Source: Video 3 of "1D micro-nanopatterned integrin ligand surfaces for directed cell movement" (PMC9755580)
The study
The authors make 10 µm-wide, 400 µm-long adhesive lines on glass. Each line carries gold nanoparticles coated with the integrin-binding RGD peptide, spaced 50, 80 or 100 nm apart; the glass around them is passivated with PEG. They film single rat embryonic fibroblasts (REF52 stably expressing YFP-paxillin) on these lines.

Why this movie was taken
It is one of three example movies (S1–S3), apparently one per spacing. From the file order this should be the 100 nm spacing, but no label in the frames confirms it. Left panel: polarized light, showing the cell outline. Right panel: the same field in the Cy5 channel, showing the nucleus stained with SiR-DNA. YFP-paxillin is not shown. Cells adhered for 2 h before filming. One image every 5 min, 10x objective; the printed clock (h:min) runs from 00:00 to 06:25. Scale bar 50 µm.

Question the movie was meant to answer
How do the shape, the two ends and the nucleus of a single cell on such a line behave over time?

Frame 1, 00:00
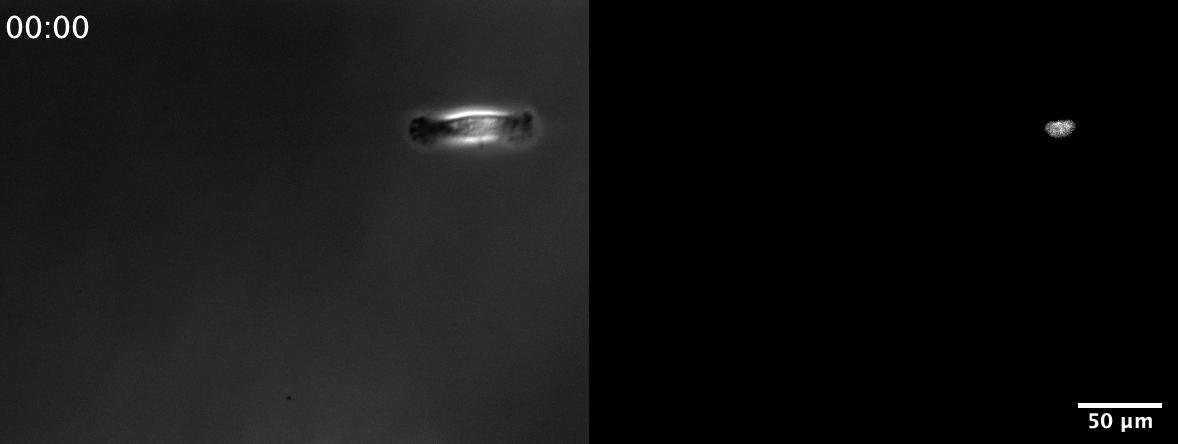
A single REF52 fibroblast sits on a 10 µm adhesive line, where its integrins can bind only RGD-coated gold particles; the surrounding PEG gives them no foothold. In fibroblasts generally, bound integrins cluster and recruit talin, vinculin and paxillin, linking actin to the substrate. Actin polymerisation pushes the ends outward while myosin II pulls them toward the middle, so each end advances or retracts according to how well its adhesions hold. A line reduces this to a one-dimensional contest between two ends. Ligand spacing tests it: above roughly 70 nm, other work shows that integrin clustering and adhesion maturation are impaired, so at 100 nm (presumed here) the ends might slip more readily.

After two hours of adhesion, the cell has already spread along the line to about 75 µm and is polarised in shape but not obviously in direction. Both ends are blunt, dark and apparently flattened, probably lamellae gripping the line, while the bright-edged middle suggests a thicker body held between them. The SiR-DNA-stained nucleus, about 18 by 10 µm, lies lengthwise almost midway between the ends, consistent with roughly balanced pulling, though one frame cannot measure force. Neither end is yet identifiable as front or rear.

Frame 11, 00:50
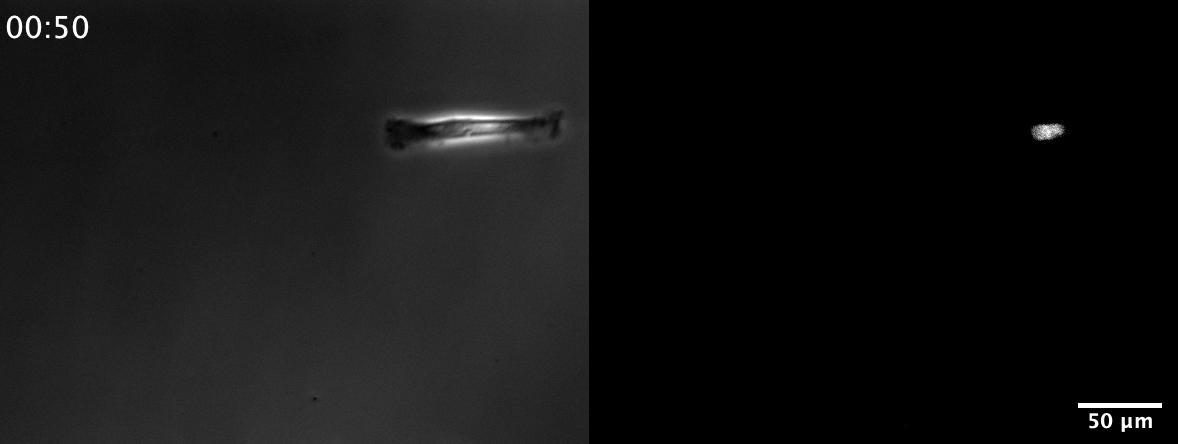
The fibroblast is stretching along its line and beginning to break symmetry. It lengthens from about 75 to 108 µm, so protrusion is outpacing retraction and neither end has visibly let go. One end stays a dense, fan-shaped pad, while the other spreads as a paler, thinner sheet with a dark strand along one edge and a T-shaped tip. The nucleus, central before, now lies about 10 µm off the midpoint toward the dense pad, making that end the likely front.

A persistent speck, probably stuck to the glass, shifts about 15 µm the opposite way, quickly and then more slowly, suggesting stage drift. Corrected for this, the front advances roughly 30 µm and the nucleus over 20 µm, while the T-shaped end gains only about 4 µm and probably acts as an anchor. A small dark spike beside the body's rear half keeps its place on the glass as the nucleus moves away, suggesting a local side attachment.

Probably, actin polymerisation drives the front forward and actomyosin draws the nucleus after it. The still-held rear should build tension, though force and adhesions are not shown. If spacing is 100 nm, the ligand still supports extension.

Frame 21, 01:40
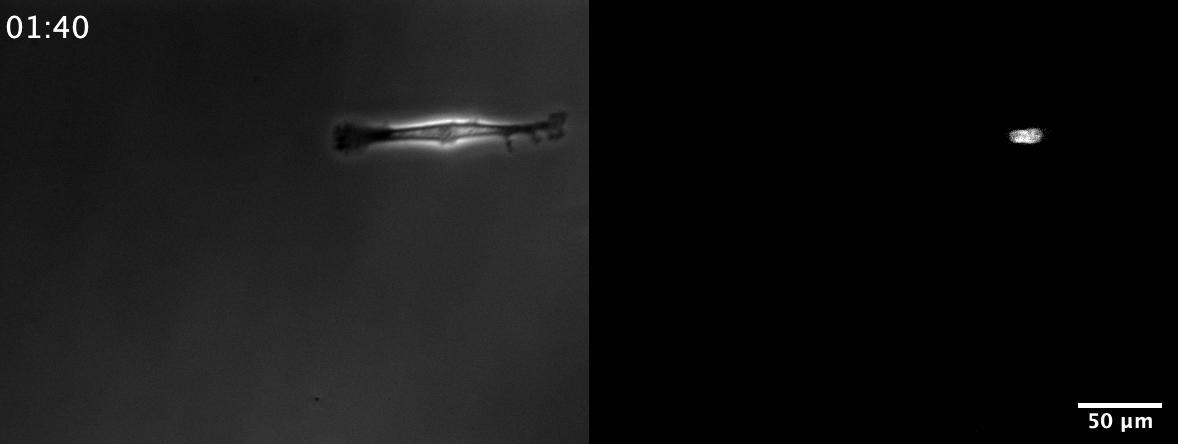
The fibroblast is now elongating from one end only: the broad end leads while the opposite end holds. The cell grows from about 106 to 140 µm, with the broad end advancing some 33 µm at a fairly steady 0.6–0.7 µm/min; stage drift is now only 1–2 µm. This supports the earlier front assignment. Actin-driven protrusion, with new integrin adhesions behind the edge, probably sustains the advance.

The rear tip has not measurably moved, but from about 01:30 its pale sheet draws in to a narrow neck and leaves short side spikes. The spike already present in the first hour still holds the same place, suggesting a long-lived local attachment left behind as the membrane around it draws in; paxillin is not shown, so this is inferred.

The nucleus follows by only about 14 µm, falling farther behind the leading edge but remaining about 8 µm ahead of the cell's midpoint. Migration is therefore incomplete: body and nucleus are moving forward, but the rear has yet to release.

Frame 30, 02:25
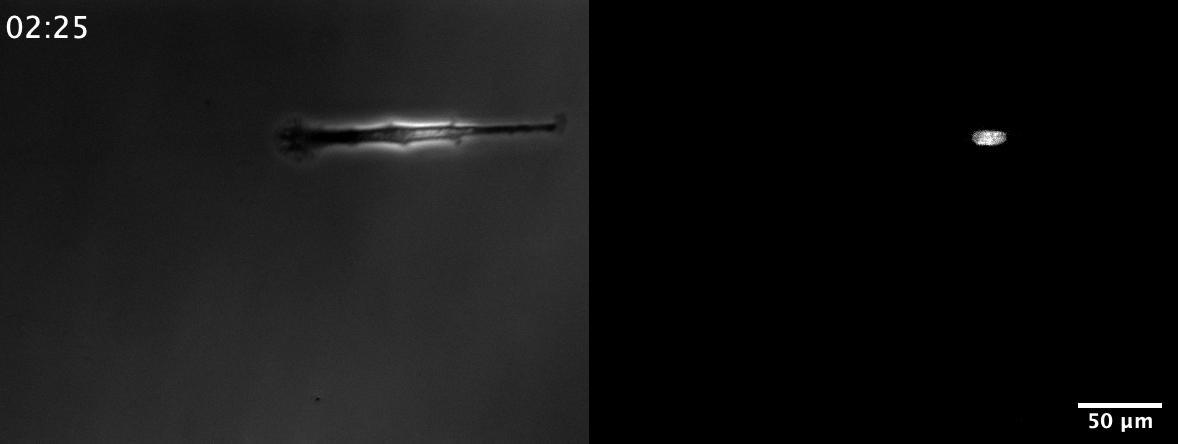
The fibroblast is still stretching against its anchored rear, but its nucleus is now catching up with the advance. The front gains another 34 µm or so, in faster and slower spells, taking the cell to about 173 µm. With the speck unmoved, drift is negligible. The front's lobed margin looks wider than the 10 µm line, so actin-driven membrane probably probes the non-adhesive PEG.

The nucleus creeps at about 0.3 µm/min until 02:10, then moves at roughly 0.9 µm/min, matching the front. Total nuclear displacement is about 22 µm, leaving it some 13 µm ahead of the midpoint. It keeps its shape, which suggests a whole-body shift, probably by actomyosin pulling forward; weakening rear resistance could contribute.

The side spikes withdraw by about 02:00, so any attachments they had were temporary. The neck becomes a thin, straight tail about 55 µm long, probably under tension, and its T-shaped tip shrinks. That tip still holds its place, so the rear seems to be losing contact area without yet detaching.

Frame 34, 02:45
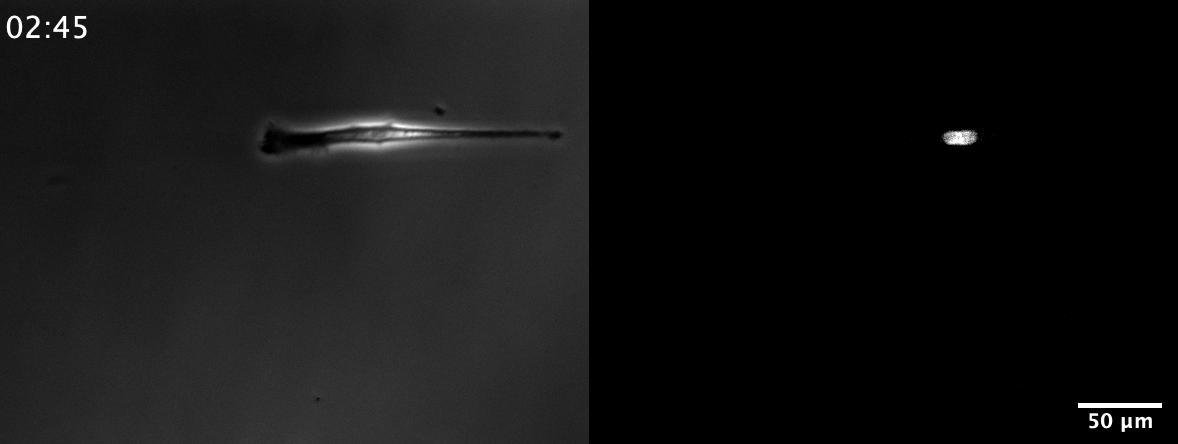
The fibroblast's body is now moving forward faster than its front, while the rear gives up part of its hold. The nucleus advances about 17 µm (roughly 0.9 µm/min, in uneven steps) against 10 µm for the front, narrowing the gap between them from about 75 to 67 µm. Actomyosin is probably drawing the body toward forward adhesions; the nucleus keeps its shape, so no strong squeezing is evident. The front's ragged lobes become more compact as its advance slows to about 0.5 µm/min.

A small side protrusion behind the body stays in place until 02:40 and is gone by 02:45, suggesting another short-lived attachment. Between 02:35 and 02:40 the forked rear tip loses its fork and swings about 7 µm sideways into line with the cell. An off-axis adhesion probably failed, letting the tensed tail straighten, though a passing particle might have disturbed it. The tip retreats only 2–3 µm, so it has slipped or re-gripped without releasing: the cell reaches about 181 µm and the tail nearly 80 µm.

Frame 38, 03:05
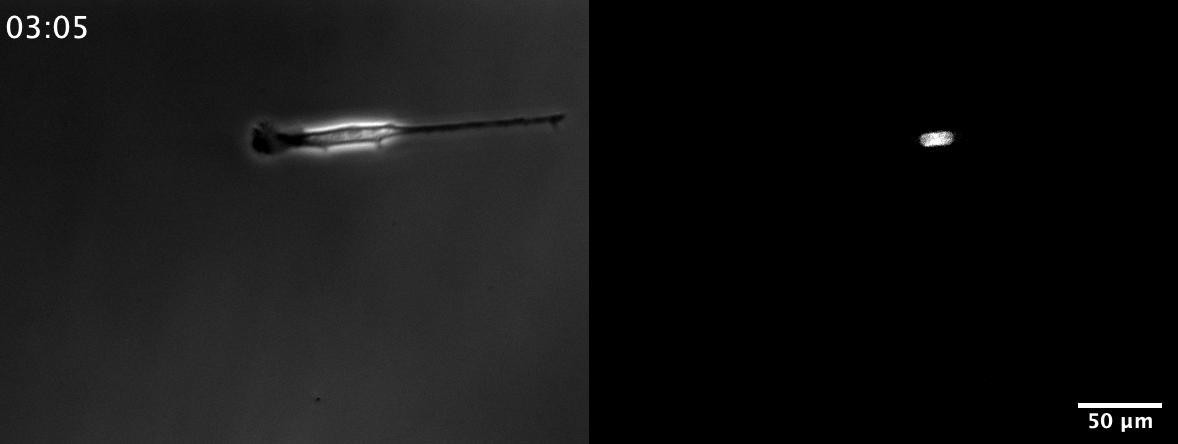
The fibroblast's nucleus keeps moving toward a nearly stalled front while the rear renews its hold instead of releasing. The nucleus travels about 14 µm, slowing from roughly 1.1 to 0.6 µm/min, against about 5 µm for the front, so their separation shrinks to about 58 µm. The body's rear shoulders barely move and two small side spikes there hold position at the end, suggesting that local attachments keep the outline in place while the nucleus slides forward inside it, probably drawn by actomyosin.

The leading lamella rounds into a compact knob on a narrow neck, probably a lull in actin-driven protrusion, before small lobes reappear at 03:05.

The rear tip forms a sideways hook by 02:55, then the straight tail tilts about 10 µm off axis. Its backward gain is only about 1–2 µm, recovering much of the earlier small slip; the cell reaches about 187 µm. The rear is therefore not just a failing anchor, as I suggested: the sideways hook suggests that it probably protrudes and re-grips nearby, although adhesions are not shown.

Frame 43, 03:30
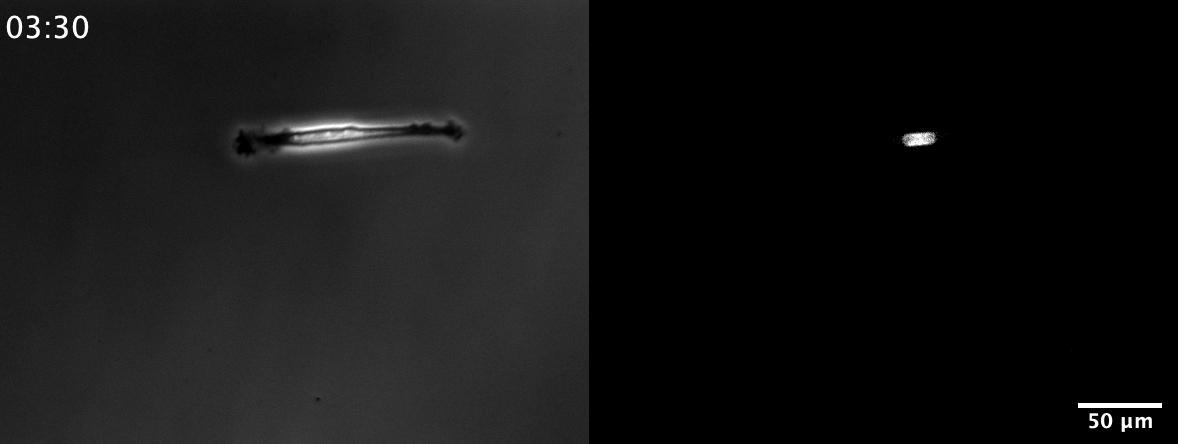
The fibroblast's rear finally lets go, turning the long stretch into net displacement. The hooked tip has already lost its off-axis hold by 03:10, when the tail swings about 8 µm back into line, so the renewed grip I inferred was short-lived. The tip stays put until 03:15, then slips about 8–10 µm by 03:20, trailing a faint thin fibre back to its old place, and retracts some 50 µm by 03:25, at least 10 µm/min. Such a jump probably reflects adhesion rupture under tension, followed by elastic and myosin-driven recoil. The cell shortens from about 190 to 132 µm.

A small dark dot then stays exactly where the tip had gripped, probably torn-off membrane or adhesion material; other fibroblasts leave integrin-anchored membrane from their retraction fibres (PMC10431708). The tail becomes thick and lumpy, probably as slack membrane and cytoplasm gather there. Its tip holds and forms small lobes by 03:30, suggesting that it re-attaches.

The front advances only about 10 µm and does not surge. The nucleus moves a similar distance, slowing to a stop after the release, so rear tension was probably not its main brake. Spikes at the rear of the body stay within a few micrometres through the recoil and disappear by 03:30, while a shoulder farther forward remains; attachments there may have shielded the nucleus.

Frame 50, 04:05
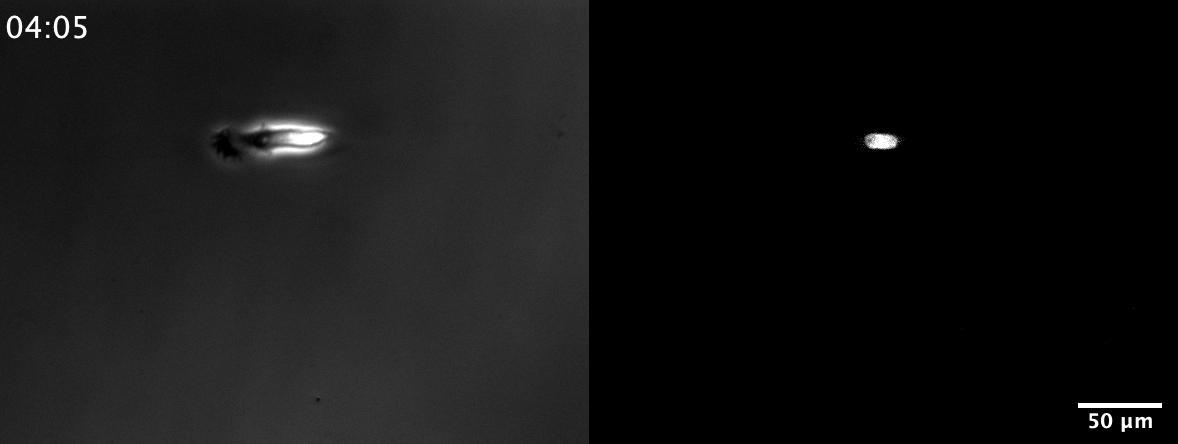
The fibroblast re-anchors its rear, stretches again, and then releases it, completing the stop-and-go cycle. The rear tip spreads and gains 3–4 µm by 03:40, confirming re-attachment, but shrinks to a small knob and then a tapered end by 04:00. The front meanwhile advances about 0.4 µm/min, lengthening the cell to about 150 µm. The dot left at the first grip site stays in place.

Angular shoulders on the body hold position until 03:55 and have largely smoothed out by 04:00, suggesting that local attachments fail there first. By 04:05 the dense rear edge has retracted about 80 µm, at least 16 µm/min, probably by elastic and myosin-driven recoil; a faint streak, perhaps a loose tail end off the glass, trails several micrometres behind it, so the true tip is uncertain. The body becomes brighter, consistent with thickening, and the cell returns to about 73 µm, near its starting length.

The nucleus creeps, speeds up to about 1 µm/min just before the release, then moves about 9 µm during it and ends behind the midpoint. Shoulder attachments may have shielded it from the first release, but it was already accelerating, so the recoil may not be the only cause. The front keeps its grip without surging.

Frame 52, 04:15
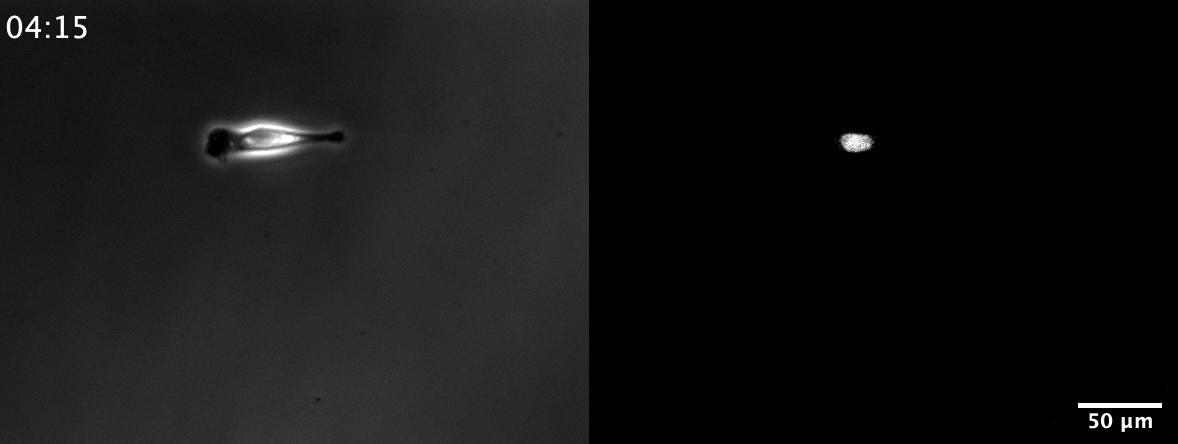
The fibroblast turns its recoil into forward body movement while its rear grips again, starting another stretch. The nucleus moves about 14 µm toward the front, roughly 9 µm of it by 04:10 (near 2 µm/min, as fast as during the recoil itself) and 5 µm after, passing from behind the midpoint to about 4–5 µm ahead. The front gains only about 3 µm, so the body is mostly catching up, probably pulled by actomyosin against forward adhesions now that rear resistance is low.

A dark knob stands behind the body by 04:10, some 6 µm beyond the dense rear edge seen at 04:05, then barely moves as the body pulls away and draws the neck thin. It may be a new actin-driven protrusion, but the faint streak already reached about this far, so it may equally be the retracted tail end settling back onto the line; its fixed position afterwards suggests that it has re-attached. The cell lengthens to about 82 µm.

The nucleus widens from about 9.5 to 11 µm by 04:10 with little change in length, probably because the slackened flanks of the body squeeze it less. The bright cytoplasm packed at the rear fades as the body thins again, while the front gathers its ragged lobes into a compact pad without losing its grip.

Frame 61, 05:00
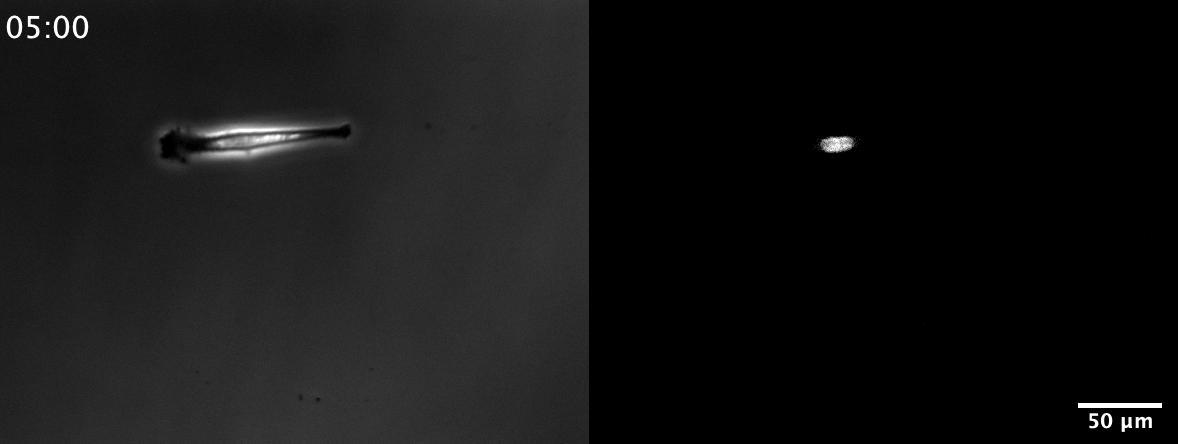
The fibroblast has entered a third stretching phase: the front now speeds up while the rear, rebuilt after the recoil, holds and even gains ground. The cell lengthens from about 83 to 113 µm. The front contributes some 28 µm of this, near 0.7 µm/min until 04:40, roughly twice its rate before and just after the release, then slows until 04:50 before advancing again by 05:00. Slackening of the cell may have allowed this faster protrusion after a short delay, though nothing here reports actin or tension. Its pad alternates between ragged and compact lobes, probably as protrusions form and fail around a core that stays attached.

The rear knob bends into a hook and shifts about 5 µm off axis by 04:30, extends about 5 µm backward by 04:35–04:40, then stays put as the tail straightens. Probably it protruded before re-gripping, so the anchor is actively renewed.

The nucleus moves about 9 µm by 04:40 but only about 3 µm afterwards, falling behind the front yet staying about 4 µm ahead of the midpoint. It narrows gradually from about 11 to 9 µm, partly by 04:20 and the rest by 04:55, as the body slims, probably because lengthwise tension squeezes it from the sides.

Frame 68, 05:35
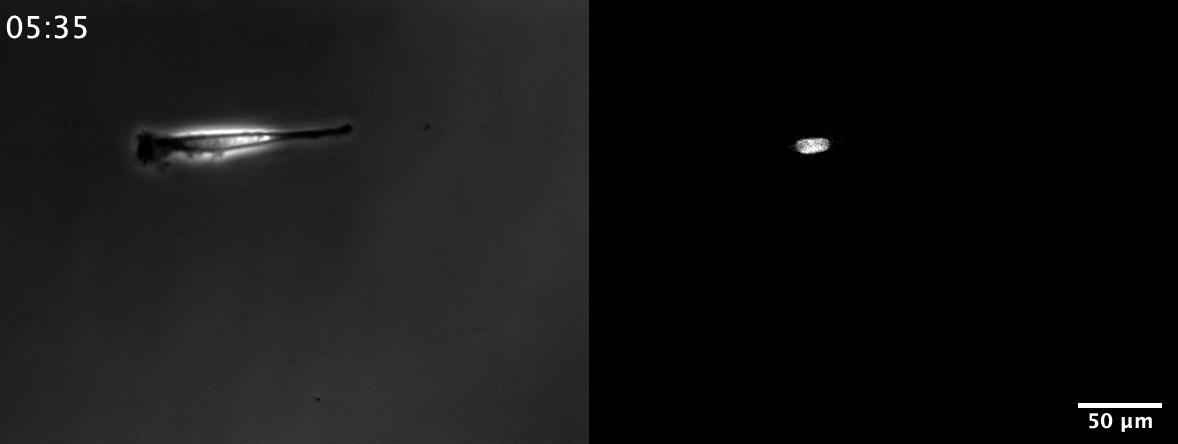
The fibroblast stays in its third stretch, but its body now keeps pace with the front instead of lagging, so the strain falls mostly on the tail. The front advances about 15 µm, roughly half of it by 05:10, then more slowly and in steps, while the rear tip stays within 1–2 µm of its place. The cell reaches about 129 µm. The nucleus also moves about 15 µm, at a fairly steady 0.4 µm/min without obvious deformation, and ends about 12 µm ahead of the midpoint. Probably actomyosin draws the body against forward adhesions while the rear simply holds.

The tail lengthens and thins behind the body, and the rear tip alternates between a knob and small forks, suggesting limited membrane activity around a persistent grip.

A small spike on the body's side keeps its place until 05:25 as the nucleus moves past, then is gone by 05:30, consistent with another short-lived attachment. The front's side lobes spread by 05:10–05:25, then largely draw in by 05:30; they probably probe the PEG without gaining lasting hold.

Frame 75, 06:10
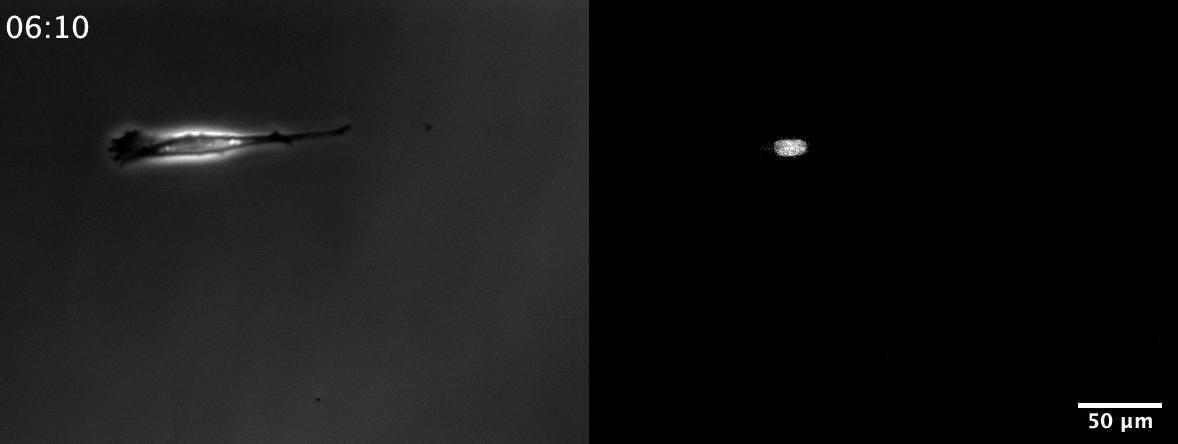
The fibroblast's rear starts to let go, then grows back instead of recoiling, so this third stretch is extended rather than ended. The tip retreats about 8–9 µm between 05:45 and 06:00, matching the front's advance and keeping the cell near 130 µm. It then regains nearly all of that by 06:10, as a thin process, and the cell reaches about 145 µm. Recoil cannot drive outward growth, so actin-driven protrusion has probably renewed the rear's reach; "simply holds" no longer fits.

A thickened node appears on the tail by 06:00 and stays nearly in place as the tip regrows beyond it, with small side spikes by 06:10. It may be membrane gathered during the slip, or a local attachment that limited it.

The front advances about 15 µm, pausing near 06:00–06:05, while its lobes spread on one side, withdraw, then form on the other. The nucleus moves about 13 µm at a steady 0.4 µm/min through both rear slip and regrowth, suggesting that its traction comes mainly from the front.

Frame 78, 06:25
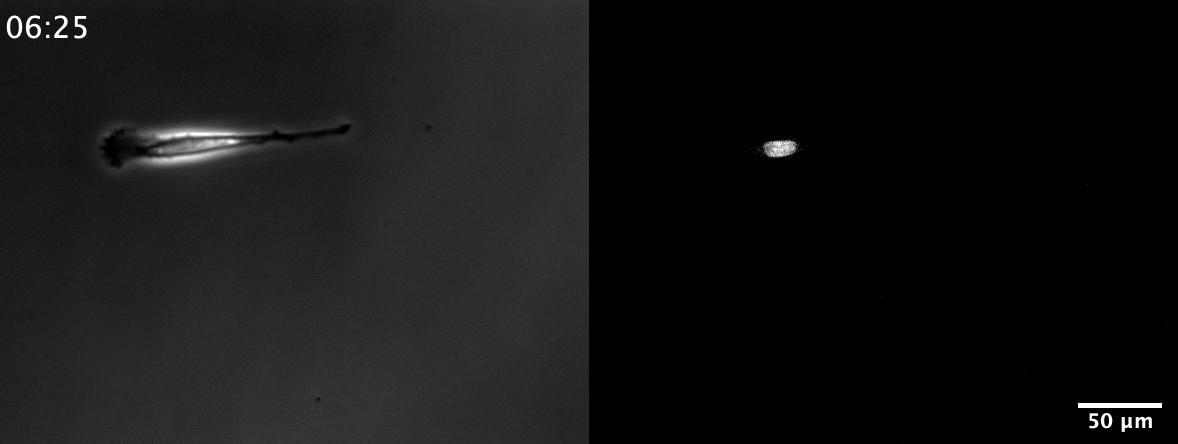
The fibroblast ends the movie still in its third stretch, with front and body moving together against a rear that holds again. The front advances about 5 µm and the nucleus about 6 µm, still near 0.4 µm/min, while the rear tip stays in place; the cell reaches about 150 µm. The front draws its ragged lobes into a compact pad by 06:15, then spreads to both sides by 06:25, probably as actin-driven lobes probe the PEG around a core that stays attached.

The regrown rear process thickens into a small knob at its tip, suggesting that it has re-attached. The tail node also keeps its place as the body moves away, which favours a local attachment, though a passive membrane bulge remains possible.

Over the whole movie, this cell keeps one front and moves by a fairly persistent advance plus two large rear releases. A third release has not happened by the end, and one cell cannot show whether ligand spacing sets this rhythm.

